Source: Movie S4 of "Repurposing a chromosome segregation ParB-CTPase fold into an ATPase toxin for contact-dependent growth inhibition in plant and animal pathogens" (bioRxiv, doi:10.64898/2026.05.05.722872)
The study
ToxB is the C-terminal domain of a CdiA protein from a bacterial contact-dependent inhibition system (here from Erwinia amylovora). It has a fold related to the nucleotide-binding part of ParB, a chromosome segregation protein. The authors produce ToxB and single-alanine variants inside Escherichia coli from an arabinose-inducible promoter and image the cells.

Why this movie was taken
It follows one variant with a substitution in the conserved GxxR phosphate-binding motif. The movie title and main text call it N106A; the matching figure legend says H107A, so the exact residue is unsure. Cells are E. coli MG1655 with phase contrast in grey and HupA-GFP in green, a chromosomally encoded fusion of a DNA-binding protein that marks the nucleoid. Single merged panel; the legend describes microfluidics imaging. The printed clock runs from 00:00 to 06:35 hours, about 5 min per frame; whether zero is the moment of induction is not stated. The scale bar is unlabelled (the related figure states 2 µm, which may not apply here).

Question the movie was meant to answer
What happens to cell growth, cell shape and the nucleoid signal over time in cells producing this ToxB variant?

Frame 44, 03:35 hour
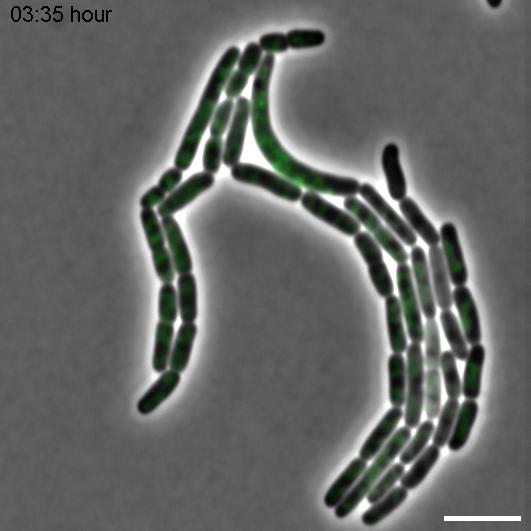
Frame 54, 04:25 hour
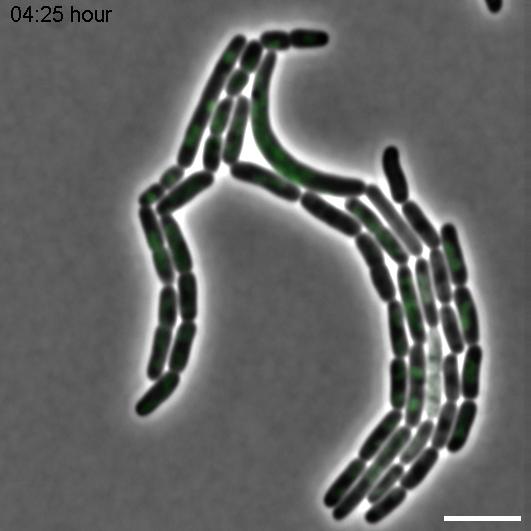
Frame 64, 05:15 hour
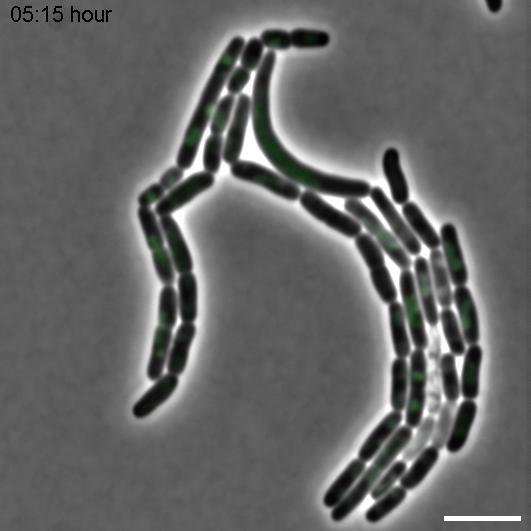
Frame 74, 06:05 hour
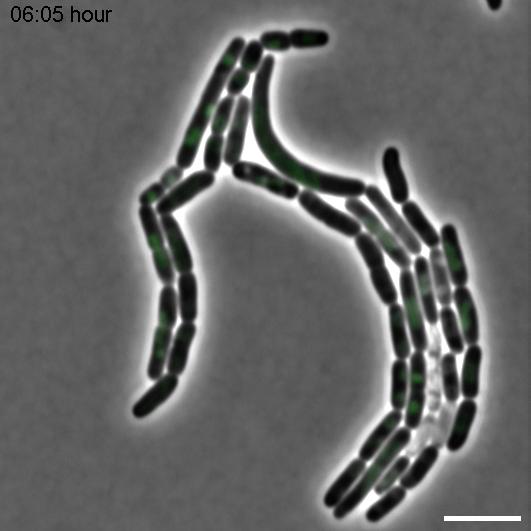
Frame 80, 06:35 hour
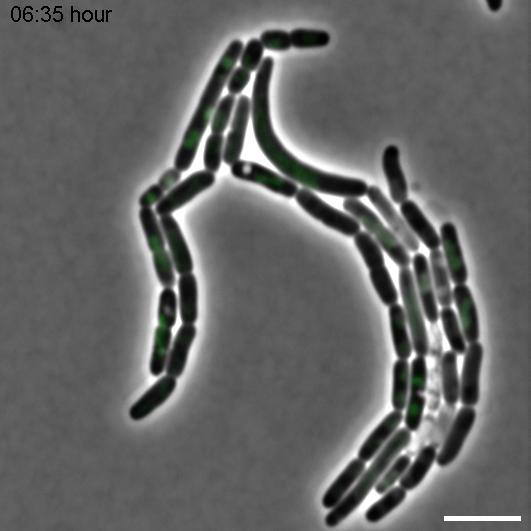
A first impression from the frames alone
Cells lengthen abruptly after hours of arrest as they lose phase density. Seen: two adjacent flank cells hold their length for a long time, then lengthen in the last 10 to 15 min, turn evenly grey and lose HupA-GFP. Established knowledge: simple loss of turgor usually shrinks a rod. Inference: lengthening during density loss suggests water entry with a yielding wall, active wall cutting, or resumed wall expansion without biosynthesis. Near-simultaneous onset in neighbours also raises shared lineage or a local signal. This may be a distinct terminal step.

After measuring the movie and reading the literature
Two arrested sister cells suddenly lengthen by 20%
After about three hours without growing, two sister bacteria poisoned by a ToxB variant stretched by a fifth within about ten minutes while they paled slightly and their DNA-marker protein became dim and spread through the whole cell; why they did so is untested.

What is not tested comes first: no permeability dye, turgor or wall readout exists for this movie, recording stops 10-15 minutes after onset, and the event is one sister pair. The cause and the fate are therefore open.

What is seen is firm. Two cells at the lower outer flank hold a nearly constant length for about three hours, then stretch. Between the steepest phase edges at the tips, one goes from 51.4 to 62.3 pixels and the other from about 53 to 63.8, each about 20%, almost all between frames 77 and 79, with almost no change in width. Earlier scatter is 0.2-0.3 pixel and drift is negligible. They are sisters from a division near frame 24, so shared timing needs no signal between cells. Six cleanly followed cells do not lengthen; three gain 2-3%, one gains 8%, and cell 30 reads 22% longer in frame 80, probably a segmentation merge that was not checked.

The claim of GFP loss needs correcting. Green reaches zero in the merged movie, but Figure S6D at 400 min shows dim HupA-GFP along both cells, where at 235 min each held a compact mass. The marker spread and was at least partly kept. Contrast fell only 10-13%, no more than dilution predicts.

Ordinary ToxB lysis looks different. In Movie S2 none of 13 followed cells lengthens after losing mCherry; about nine shorten clearly and four stay within jitter. Movie S1 chains shrink as they fade. Short rises just before mCherry loss in three S2 cells remain undecided. Movie S3 gives one weak parallel, a 5% jump with falling density and GFP, where focus may have shifted. None of the three movies shows a 20% step, and all use wild-type ToxB.

Swelling of cells that retain most large molecules, behind a lengthwise-yielding wall, fits best, at about even odds. Resumed growth is the main rival: about 10% per five minutes equals the young colony's rate. The near stop in the last frame and the paling speak against it, but do not exclude it. A medium switch is unlikely, since inducer ran seven hours and other cells did not respond.

The source passages read mention early elongation, rupture and death, not this step; Figure S6D prints the end state without remark. The nearest paper, on complement killing, reports 5-10% swelling before permeation; 15-30% envelope expansion without wall insertion is also known. What remains new is small: a late, fast, lengthwise step with marker dispersal in one sister pair.

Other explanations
1) Resumed growth or escape from the toxin (about 0.28). For: about 10% per 5 min equals early colony growth (dark area 2497 to 5702 px over frames 1-9, doubling about 34 min); constant width; marker spreads again. Against: extension nearly stops in frame 80, cells pale, GFP shows no separate nucleoids. Not excluded; needs longer recording.
2) Ordinary lysis or leak of cytoplasm (about 0.1). For: paling; GFP dims; late permeabilization is reported. Against: GFP remains; 0 of 13 Movie S2 losses lengthen afterwards, though that is wild-type ToxB in another strain.
3) Medium change or osmotic downshift (about 0.05). Cells return to LB after 7 h of inducer, near the end of the movie. Against: figure labels the end 400 min; cells 10, 27, 28, 34, 37, 43 do not lengthen. The zero of the clock is not stated.
4) Tilt, sliding or halo (about 0.05). Against: gradient-based tips, no drift, both cells, constant width, free tip of B advancing. Flattening of tilted cells is not wholly ruled out.
5) Signal between neighbours (about 0.02). Shared lineage suffices.

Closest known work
Nearest: PMC11612287 (opened by passages). E. coli under complement attack swell 5-10% in diameter just before inner membrane permeation, attributed to turgor on a weakened envelope. Same: swelling of dying cells before permeation. Differs: outside attack, widening, smaller. 
PMC10350831 (opened by passages): with wall insertion stopped, E. coli still expand surface 15-30% up to lysis, beyond elastic stretch. Same: size of expansion. Differs: follows growth, not a step after hours of arrest. 
PMC3869158 (opened by passages): after downshock some cells leak GFP yet stay phase dark. Same: non-bursting fates. Differs: shock-driven, seconds, GFP lost. 
PMC12704722 (abstract opening only): earlier ParB-CTPase fold survey. 
Left as new: a two-frame lengthwise step of about 20% after hours of arrest in one sister pair with the nucleoid marker spreading. Eight searches found no such report; they match titles and abstracts only.

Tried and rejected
Drift, splices, brightness: shifts 0.15 px or less, constant background. Threshold bias: gradient tips give the same gain. Complete loss of GFP: rejected by the figure's GFP panel. General behaviour of fading cells: not seen in Movies S1 and S2. Upper cell 11 as a further case: pales in its lower half but does not lengthen (55.6 to 54.3 px). 
Undecided: cell 30 (+22% at frame 80, probable merge, unchecked) and cell 16 (+8%). Cells 41 and 42 gave one shared value, so they are merged. Brief length rises in Movie S2 just before mCherry loss (4_20, 14_14, 31_12) may be segmentation jitter; the montage did not settle it. If real, short swelling before ordinary lysis would make the finding less special.

